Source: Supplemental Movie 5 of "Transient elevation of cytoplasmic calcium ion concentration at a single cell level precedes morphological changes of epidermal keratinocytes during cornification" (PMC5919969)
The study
The authors use two-photon microscopy in living, isoflurane-anaesthetised mice to follow the calcium concentration in the cytoplasm of epidermal keratinocytes, in the basal layer and in the upper (granular) layer of the skin.

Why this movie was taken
It is part of the description of calcium in the basal layer, the lowest layer of the epidermis, in the steady state, with no wound or drug. The mice express the calcium sensor GCaMP3 systemically (green, brighter when calcium rises). Red is autofluorescence; blue is second-harmonic generation from dermal collagen. The matching figure is of ear skin and marks a hair shaft with an arrow; these frames carry no such label. Single panel, seen as a horizontal view. The printed clock (h:m:s) runs from 00:00:00 to 00:10:00; the frame interval is not stated, but about 101 distinct images suggests roughly 6 s. Scale bar 50 µm.

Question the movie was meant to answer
Does calcium in basal-layer cells change over time in undisturbed skin, and if so, where, for how long and in what spatial arrangement?

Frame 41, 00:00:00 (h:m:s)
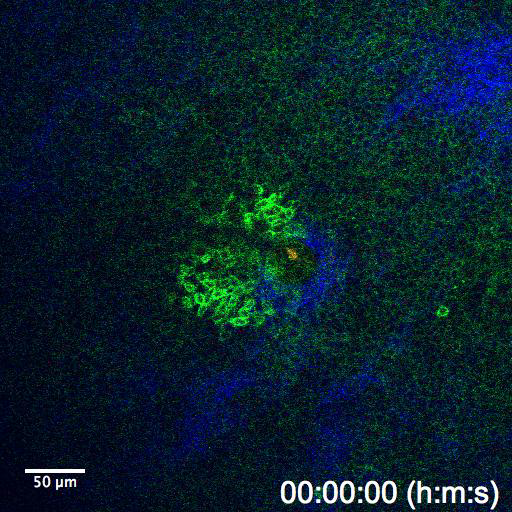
Basal keratinocytes form the proliferative bottom sheet of the epidermis, resting on a basement membrane above collagen-rich dermis and continuous with the outer wall of each hair follicle. They normally keep cytosolic calcium low; in cultured keratinocytes and other epithelia, release from the endoplasmic reticulum and entry through membrane channels can raise it briefly, and gap junctions or extracellular ATP can pass the rise to neighbours (PMC3963930). GCaMP3 reports that rise, so the movie asks whether undisturbed basal cells signal at all, and whether alone or in groups.

At the start, some cells already appear to have high calcium. Dozens form two neighbouring patches, the larger about 75 µm across, beside a round, autofluorescent hair follicle bordered by dermal collagen. The hair shaft leaves the follicle along the narrow gap between the patches and probably shades the cells beneath it, so the two patches may be one group of active cells. Their GCaMP3 signal forms rings around dark centres, as expected of a cytoplasmic sensor kept out of the nucleus. One cell well away from the follicle is bright by itself, while most of the surrounding sheet is near background. This clustering suggests that neighbours share a signal or a local trigger, perhaps linked to the follicle. A single frame cannot separate an ongoing calcium rise from lastingly higher sensor levels or from the tilt of the optical plane through the layer; changes over time will.

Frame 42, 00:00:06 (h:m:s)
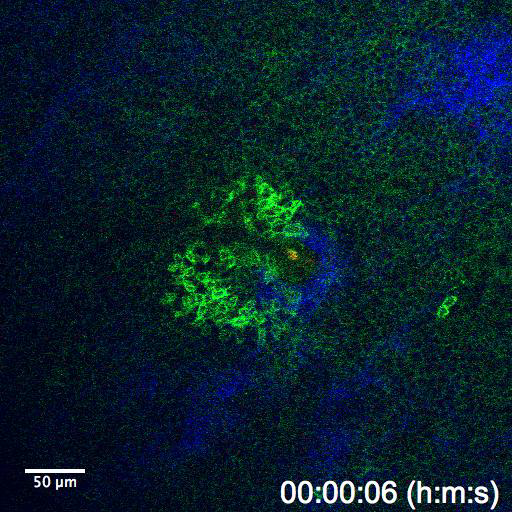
Calcium is rising in additional basal cells at the edges of both patches, so this is an active signal spreading outward from the follicle region. Within 6 s the larger patch gains cells on its side away from the follicle and fainter ones just beneath the follicle, while the upper patch extends outward. Its margins advance roughly 5–15 µm, about a cell width, or 1–2 µm/s. Some cells on the follicle-facing side of the larger patch look dimmer, which hints at a moving band whose rear is recovering as calcium is pumped back out or into stores.

The lone distant cell now has a bright neighbour, so a small independent spread has probably begun there. Cell-by-cell recruitment fits IP3 or calcium passing through gap junctions, or ATP released locally; these frames cannot tell which. The hair shaft and collagen stay in place, which argues against tilt or a focus shift, and lastingly higher sensor levels cannot explain newly lit cells.

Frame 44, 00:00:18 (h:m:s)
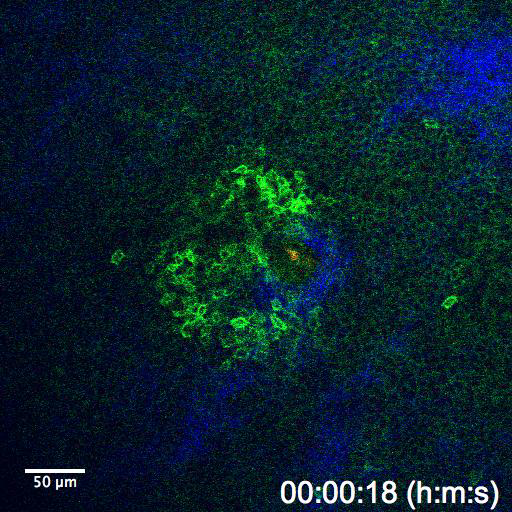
The calcium signal keeps moving outward as an expanding, broken band, because new basal cells join at its outer edge while many cells behind it recover. Over 12 s the upper patch advances roughly 10 µm and the larger patch's margin farthest from the upper patch about 15 µm, or 1–1.3 µm/s. Cells in the larger patch's interior and on the upper patch's follicle-facing edge lose GCaMP3 signal, supporting a recovering rear, probably through pumping of calcium into stores or out of the cell. Recovery is uneven: a few cells below the follicle stay bright, and some signal strengthens against the follicle wall.

Sporadic signalling also occurs away from the wave. Of the distant pair, one cell faded within 6 s and no third joined, so the spread I suggested there did not continue. Elsewhere, two or three touching cells lit together by 12 s; by 18 s all but one had recovered, so cells that start together can clear calcium at different rates. A new cell also appeared about 35 µm beyond the larger patch. Such gaps suggest independent firing, although a diffusible signal such as ATP could reach the nearer cell.

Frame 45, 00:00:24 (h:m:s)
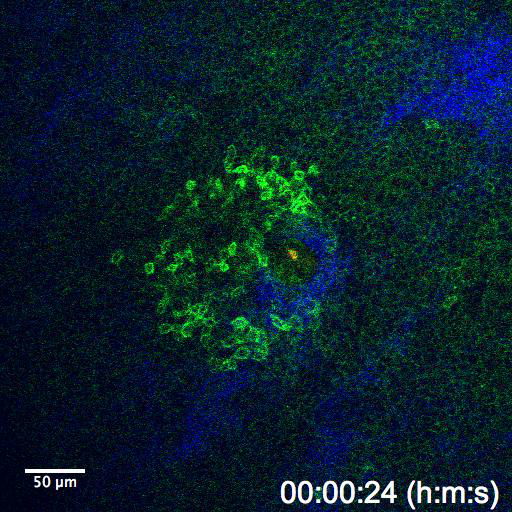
The calcium wave is breaking into separate cells as it expands: single basal keratinocytes fire at its edge while many behind them recover. Bright cells now appear at the outer end of the gap under the hair shaft, joining the two patches into a broken arc that wraps the follicle but is nearly dark inside. The edge still gains roughly 6–10 µm in most directions, close to its earlier pace, and one cell lights roughly 10–15 µm beyond the larger patch, so spread is becoming patchy rather than clearly slower. Cells in that patch's outer middle have dimmed, whereas a few nearer the follicle stand out brightly, so recovery does not follow distance strictly. Cells probably differ in sensitivity to ATP or IP3, or in coupling to neighbours.

The remaining cell of the distant pair has nearly faded, so its rise was transient. The cell ahead of the larger patch is also dimming before the arc reaches it, which favours independent firing, though diffusing ATP remains possible.

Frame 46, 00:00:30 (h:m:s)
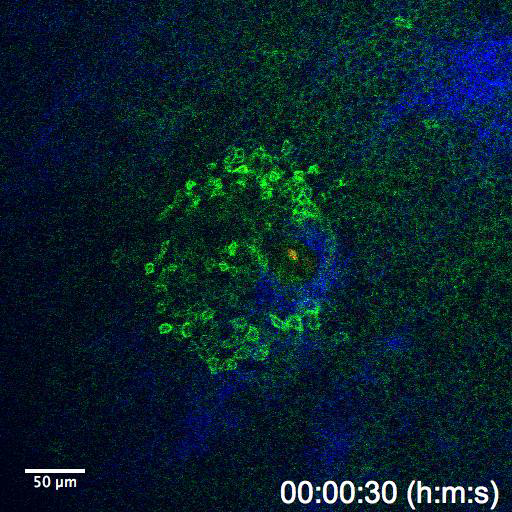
The calcium wave is now a thinning ring: recovery in its interior is outpacing recruitment at its edge. Many keratinocytes in the larger patch's middle and outer part have lost GCaMP3 signal within 6 s, while the margin farthest from the follicle has hardly moved and rests on a few bright cells that were already active. Spread continues on the flanks, where cells brighten on the dermal side of the follicle beneath its collagen border and a few new ones light beyond the upper patch. The front is probably running out of messenger or well-coupled, sensitive neighbours in some directions. A few cells near the follicle stay high, so rises differ in duration.

The ring's centre lies roughly 40 µm to one side of the hair shaft, so the trigger was probably at the follicle's rim or in the epidermis just beside it.

Far away, a new small site, perhaps two cells, fires while two other isolated cells fade, supporting brief independent signalling.

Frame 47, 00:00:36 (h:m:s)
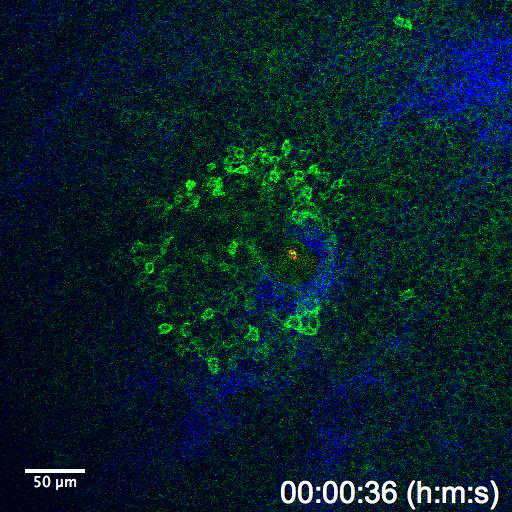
The wave is dying back unevenly: most of the larger patch's former territory is recovering, while recruitment continues at a few points on the ring. Along the margin farthest from the upper patch, many keratinocytes lose GCaMP3 signal within 6 s, leaving scattered bright cells with no new ones beyond them, so propagation has probably stalled there. Signal along the near follicle wall also fades. In contrast, the cluster beneath the follicle's collagen border brightens, although one cell at its edge fades. On the side opposite the follicle, cells light up about 10 µm beyond the earlier edge, and others strengthen outside the upper patch near the follicle. Local differences in coupling, receptor sensitivity or calcium clearance could explain this patchiness.

Far away, the small site resolves into two adjoining cells that have brightened together, suggesting local coupling or a shared stimulus. Another isolated site appears roughly 65 µm from the nearest strongly active cells, across dim tissue, which favours independent firing.

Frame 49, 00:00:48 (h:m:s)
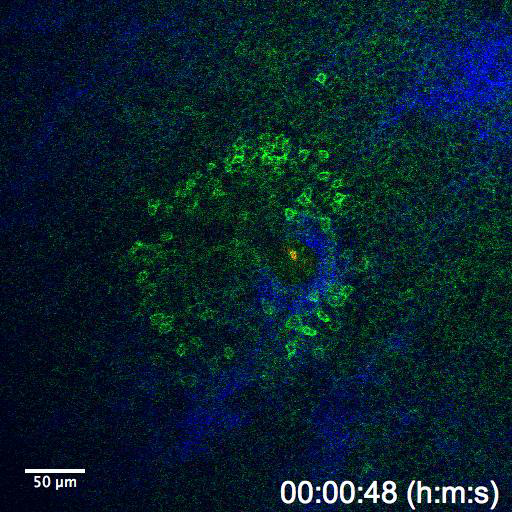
The calcium wave is now advancing mainly around the follicle, while the rest of the ring thins. Both arms are bending behind it: the compact cluster beneath the follicle has given way to a looser group of newly bright keratinocytes, extending outward and along the collagen border, while cells beside the upper arm also light. A faint cell lies between the arms, but they have not joined. Much of this change comes in the last 6 s, with cells appearing roughly 20 µm past the cluster, so relay through cells outside the optical plane or diffusing ATP is plausible.

The interior is nearly dark, including the long-lasting cell near the follicle. The upper arc still recruits cells, and a few weak new cells light along the margin I called stalled, so spread there is better described as slow and sparse.

The far pair rose and faded together within about 12–18 s. A new single cell fires about 60 µm beyond the upper arc, with no bridge of active cells, again suggesting independent signalling.

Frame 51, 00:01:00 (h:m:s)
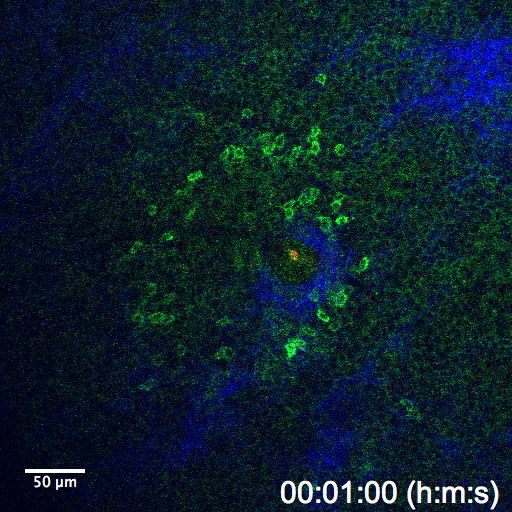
The calcium wave is running down into scattered firing: fewer keratinocytes are active, and most rises are no longer contiguous. The margin farthest from the follicle loses signal, especially in the last 6 s, and the upper arc thins, yet its follicle-side end recruits cells roughly 15 µm farther out. Beyond the arc, one cell lights about 20 µm ahead within 6 s and then fades, suggesting a sparse or out-of-plane relay, or diffusing ATP.

Around the follicle, the arms still have not joined. The faint cell between them brightens steadily over 12 s, but the loose group below thins rather than advancing, so recruitment has shifted from the follicle side back to scattered points along the upper arc and far margin. A few cells there stay bright for at least 12 s, while others fade within 6 s, again suggesting that release or clearance differs between cells.

The isolated cell beyond the upper arc peaks and begins recovering without recruiting neighbours. A new faint site, probably two cells, fires about 100 µm from the follicle group, favouring independent signalling.

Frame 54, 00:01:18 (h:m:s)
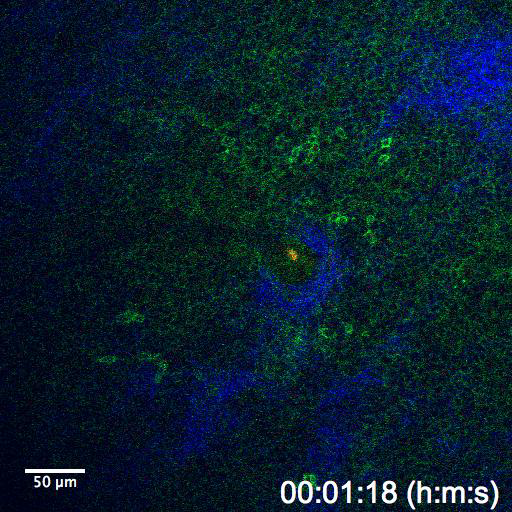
The calcium wave has almost finished: recovery now clearly exceeds recruitment, leaving a few basal keratinocytes active at its margins. The upper arc dims stepwise over 18 s, and its former interior stays near background, so cells already swept by the wave are not visibly re-firing. They may be refractory, or the trigger may have ended.

New rises still appear mostly farther out. Two cells light within the last 6 s about 40 µm past the upper arc's end, one fires beyond the larger patch's far margin, and two join in turn outside the upper follicle arm. This sparse outward order fits a weakening relay or diffusing ATP, although independent firing could explain the isolated ones. The cell between the follicle arms recovers without bridging them, and the bright group below gives way to weak signals beside it. One cell near the collagen border stays high for at least 18 s.

The faint distant site has recovered, while another, about 110 µm below the follicle group, has stayed active for at least 12 s alone.

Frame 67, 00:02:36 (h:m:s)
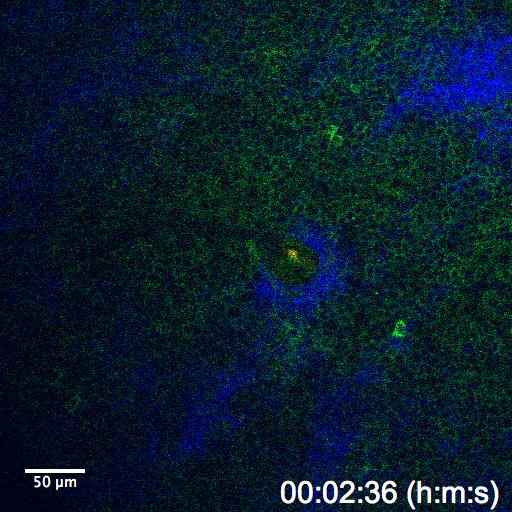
The wave is over, and the basal sheet has settled into sparse firing: one to a handful of sites at a time, mostly single keratinocytes but sometimes two or three touching cells, with no coherent front. By 1:30 the arc and the far-margin cells have nearly all recovered; at 2:00 only one bright cell remains, yet several sites are active again at 2:12. These later rises do not move steadily outward, which favours independent firing over a residual relay.

Local linkage persists. At 2:18 a touching group lights beyond the follicle and recovers within about 6–12 s, and another over dermal collagen lasts about 24 s. On the collagen side of the follicle, one cell fades as another lights about 25 µm away, twice, without visible bridging cells.

Against the opposite follicle wall, a few small cells within the first wave's central territory raise calcium together at 2:12; one stays high to about 2:30 and is fading by 2:36. They recruit no one further, so activity at this site does not always become a wave. A weak, steady GCaMP3 signal beside them does not switch off between frames, unlike the brief rises elsewhere.

By 2:36 an adjoining pair fires within or beside the old upper arc, so any refractoriness there was probably temporary, though I cannot show that the same cells re-fired. Most cells probably lack enough messenger, or coupling, to recruit neighbours.

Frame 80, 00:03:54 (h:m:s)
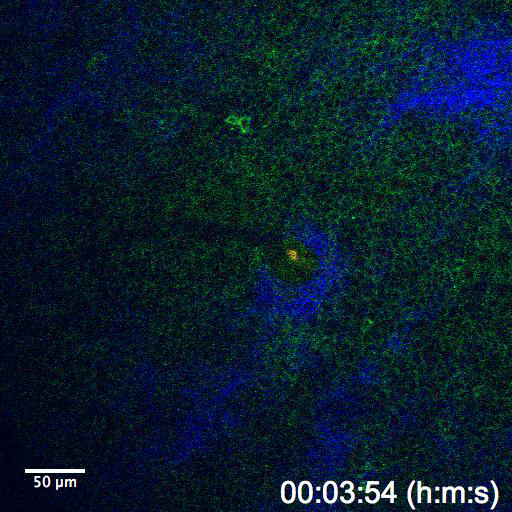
Sparse firing continues without another wave, but one exchange between neighbours shows that local linkage persists. On the collagen side of the follicle, the keratinocyte bright at 2:36 is joined by an adjoining cell about 12 µm away by 2:48. The first has recovered by 3:00 while its neighbour is still high, and by 3:12 both are quiet. This ordered hand-off fits IP3 or calcium crossing gap junctions, or brief ATP release, with too little messenger to recruit a third cell. Chance firing is less likely but possible.

Elsewhere, single cells fire far apart at 3:00 and 3:12, and at 3:30 almost none are active, so the activity is intermittent. By 3:54 two or perhaps three touching cells, silent 12 s earlier, are bright about 120 µm from the follicle. They could share a trigger or have relayed quickly; sampling cannot separate these. Small clusters away from the follicle support a capacity spread through the basal sheet, with clearance normally keeping rises short and local.

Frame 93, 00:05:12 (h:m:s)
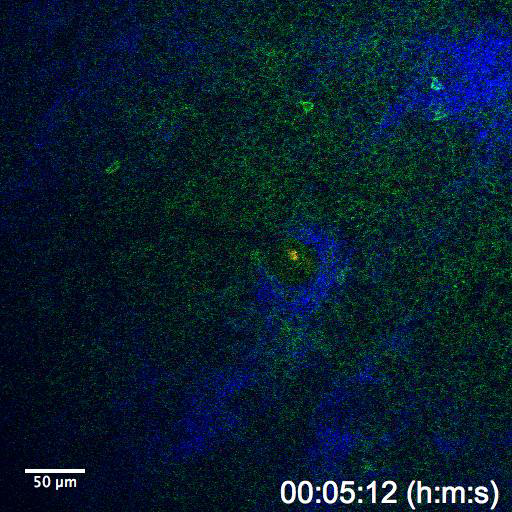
Basal keratinocytes keep firing singly, at changing sites across the sheet, so resting activity here is mostly brief, local calcium release that fails to spread. The touching cluster of 3:54 recovers within 12 s without recruiting a surrounding ring, so whatever its cells shared stayed below the threshold for a wave. By 4:06 about five separate cells are bright instead, far apart and with no ordered path between them; two persist to 4:18, while the others have recovered.

Durations differ widely. One cell far from the follicle is bright at each view from 4:18 to 4:48, about 30 s, suggesting sustained release or slow clearance, although repeated spikes could look the same. A keratinocyte at the follicle's collagen border climbs from about 4:36, peaks near 5:00 and is fading by 5:12, so this region remains active intermittently.

At 5:12 four cells are bright, three of which began 6–12 s earlier. Two of them, about 25 µm apart beside dermal collagen, switch on in turn, one at 5:00 and the other by 5:12. That order could be a weak relay, but no active cell bridges them, so coincidence is equally possible.

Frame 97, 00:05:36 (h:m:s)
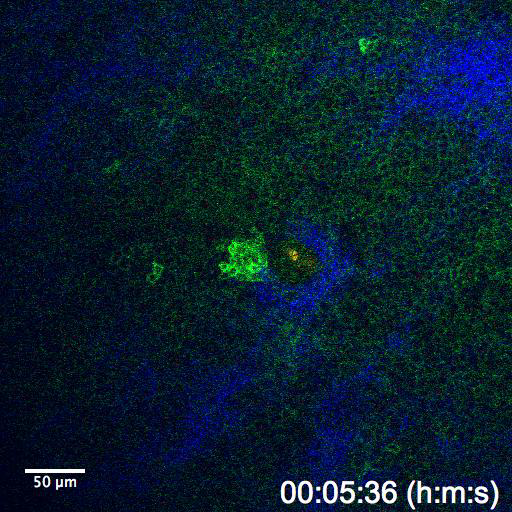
The basal sheet launches a second calcium wave, and this time its onset is visible. At the follicle's rim, a packed group of keratinocytes about 30 µm across has high calcium by 5:24, though none but one weak signal stood out there 6 s before. Neighbours then join on several sides, widening the group to about 35 µm, then 40 µm. The initial burst crossed at least two cell widths in 6 s, but the edge now gains only about 0.5 µm/s. A stronger local trigger probably recruited the first cells almost together, through IP3 passing between them or an ATP puff. The core is still bright after 12 s, without the dark interior of the earlier wave.

The group lies about 40 µm from the hair shaft, at the earlier ring's centre and over the cells that fired briefly at 2:12, so one site is probably being retriggered. The weak signal, against the follicle wall about 15 µm from the burst's centre, has stayed about twice as bright as the surrounding sheet between the waves. Another movie from this study is described as showing clustered rises around a continuously fluorescent cell, so this one is a candidate source. However, it rises sharply only by 5:36, about 12 s after its neighbours, so a calcium rise within it did not visibly lead the burst. Poor coupling now looks a weaker explanation for isolated firing than I suggested; weak triggers may suffice. A distant cell lit before the burst, so it probably fired independently, and adjoining signal appears by 5:36.

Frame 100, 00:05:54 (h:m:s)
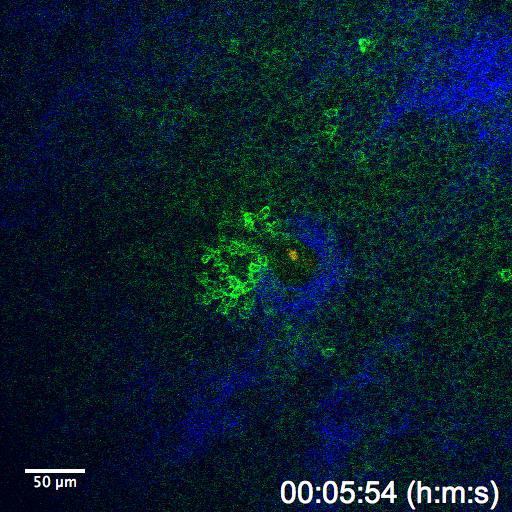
The second wave is now a true outward-travelling calcium wave. Keratinocytes join at its edge while those in the first-lit core recover, so a dark centre starts to open by 5:42–5:48 and widens by 5:54. Core cells therefore stay high for roughly 20–30 s before calcium is cleared, probably into stores or out of the cell. The margin gains about 20–30 µm in 18 s, or 1–1.6 µm/s, so the slower 0.5 µm/s belonged only to the start-up phase and the front matches the first wave's pace.

Separate cells light on the far side of the hair shaft, where the first wave had its upper patch, then form a small cluster reaching the follicle wall. The wave has therefore crossed beneath the shaft; the dim strip between the patches is probably shade from the hair rather than a break in coupling. The same two-patch shape again supports retriggering at one site.

Elsewhere, one cell stays bright throughout, another flashes below the follicle, and new sites fire about 90 µm or more away, so independent firing continues.

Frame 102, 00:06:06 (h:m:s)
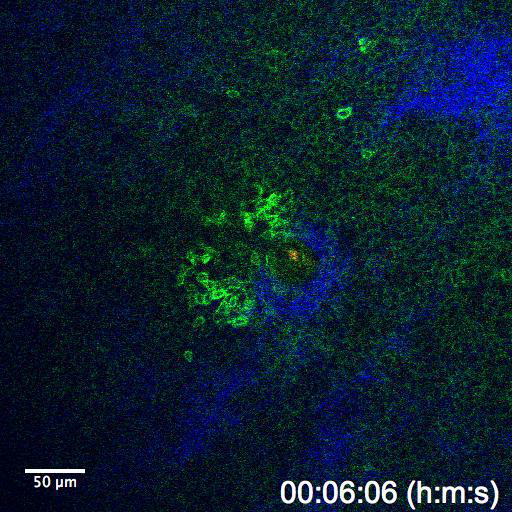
The second wave keeps travelling outward as a broken ring, and it is retracing the first one. Keratinocytes at its edge join over 12 s, while those it has already passed recover. The larger patch's outer margin gains about 10–15 µm and the upper patch spreads about 15 µm away from the follicle, so the front holds roughly 1 µm/s. Cells against the near follicle wall lose most of their GCaMP3 signal, probably as calcium is pumped out or into stores.

By 6:06, some 42 s after the burst, the active cells match those of 0:00 almost cell for cell, including a small group beyond the hair shaft. The first wave therefore probably began about 40 s before the recording, and cells that took part in it can fire again about six minutes later. A shared starting point and stable links between neighbours would both favour such a repeat.

One cell lights about 30 µm or more beyond the larger patch by 6:00 and stays active. Diffusing ATP or out-of-plane relay could reach it, but independent firing is possible.

Far away, two nearby cells recover within 6 s; another fires about 10 µm from one of them by 6:06. With no active cell between these times, delayed linkage is uncertain. A separate distant cell stays high throughout, so clearance or release still differs between cells.

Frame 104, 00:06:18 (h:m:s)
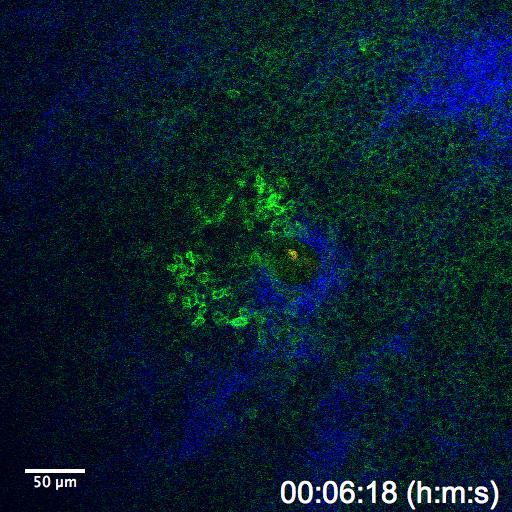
The second wave is thinning into a ring as recovery overtakes recruitment, as the first did. Over 12 s the larger patch's margin farthest from the follicle moves out about 10 µm and the upper patch's outer tip about 10–15 µm, so the front still travels near 1 µm/s. The pattern now most resembles that of 0:12, so the second wave is following the first in both route and pace. Behind the front, the dense group on the larger patch's follicle-facing side is still bright at 6:12 but has largely recovered by 6:18. Those neighbours probably started together and clear calcium on a similar schedule. One cell nearest the follicle's collagen border stays high, with faint signal beyond it, so spread under the follicle may be starting.

Cells just beyond the hair shaft form a short chain, nearly closing the arc on that side. The wave thus reaches both sides of the shaft, and the dim strip that remains is where the hair lies above the sheet.

The cell ahead of the larger patch fades before the front arrives, and a strongly active distant cell recovers within 6 s without recruiting neighbours. High calcium in one cell is evidently not enough to start a wave.

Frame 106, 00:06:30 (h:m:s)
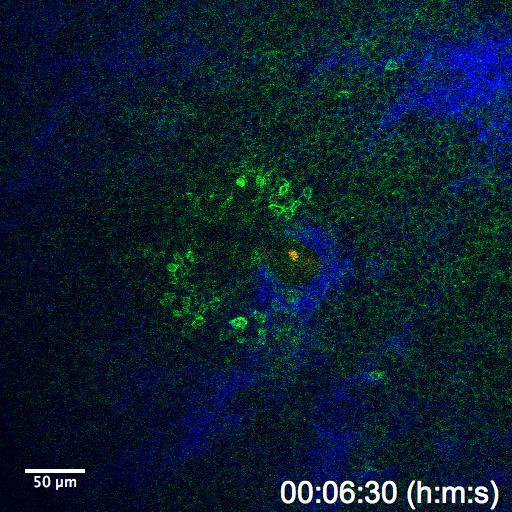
The second wave is now losing calcium faster than it recruits: within 12 s the dense arcs have thinned to separate keratinocytes. The chain beyond the hair shaft lasts to 6:24 but has mostly recovered by 6:30, and the larger patch dims broadly while its outer margin gains only about 5–9 µm. The front has therefore slowed below its earlier 1 µm/s, as the first wave did, probably because messenger is diluted or cleared as the ring widens.

Spread continues mainly at the two ends beside the follicle. Past the upper patch, one cell flashes at 6:24; by 6:30 it has faded and a cell between it and the patch is active, so recruitment is not strictly ordered outward. At the other end, neighbours light toward the collagen border around a cell that stays high throughout, again pointing to unequal release or clearance.

Independent firing persists: a cell about 100 µm away stays active from 6:24 to 6:30, another flashes and recovers, and two new cells fire far beyond the upper patch.

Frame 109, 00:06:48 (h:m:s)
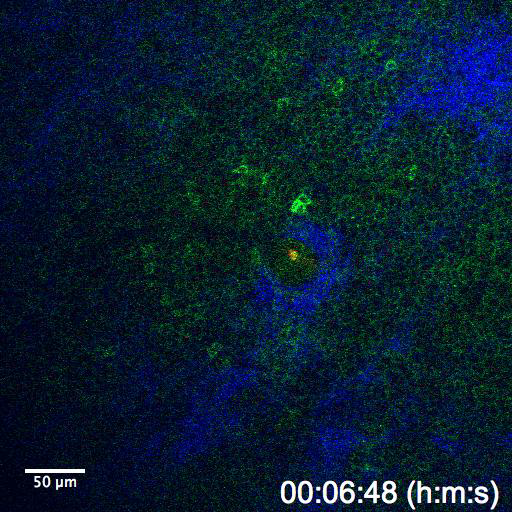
The second wave is ending by clearance: within 18 s most keratinocytes of both patches return near baseline, about 85 s after the burst, a course broadly like the first wave's. The larger patch thins to a few cells by 6:42 and is almost silent by 6:48, with no continuous front beyond it. The long-active cell near the collagen border fades too, so its slow recovery was transient.

Recruitment persists only in spots. One keratinocyte against the follicle's collagen border is active at 6:36–6:42, then recovers, while two adjoining cells at the upper patch's follicle end remain high. They pass the rise to no visible chain around the follicle, so the arms again fail to join; weak coupling, local refractoriness or depleted messenger could explain this.

Elsewhere, a cell lights about 95 µm from that pair by 6:42, and a few new sites appear beyond the upper patch by 6:48. Their wide, unordered spacing favours a return to independent firing, although diffusing ATP could reach the nearer ones.

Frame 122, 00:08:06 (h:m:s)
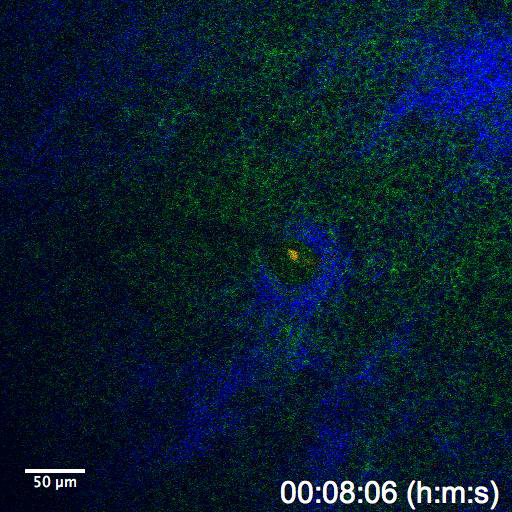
The second wave is over, and the basal sheet returns to sparse, local firing, then almost complete quiet. Within 12 s the remaining sites at the wave's edge mostly recover, but about 130 µm from the hair shaft, a keratinocyte already active at 6:48 is joined by two touching cells. By 7:12 mainly the middle one remains high, and by 7:24 all three have nearly recovered. This resembles the earlier hand-off and fits limited spread through gap junctions or local ATP, so that site was not purely solitary, as I implied.

Beside the follicle, the adjoining pair fades, and a cell about 20 µm farther along the collagen border stays high from 7:06 to 7:24. A weak relay is possible, but no bridging cell is visible.

Other single cells remain high for 12–18 s without recruiting neighbours. One, active at 7:42–7:54, lies under 20 µm from where the second wave began, so any refractoriness there had lifted about two minutes after the wave passed, yet its rise starts no new wave. By 8:06 only one weakly active cell remains, so near-quiet is part of the resting state.

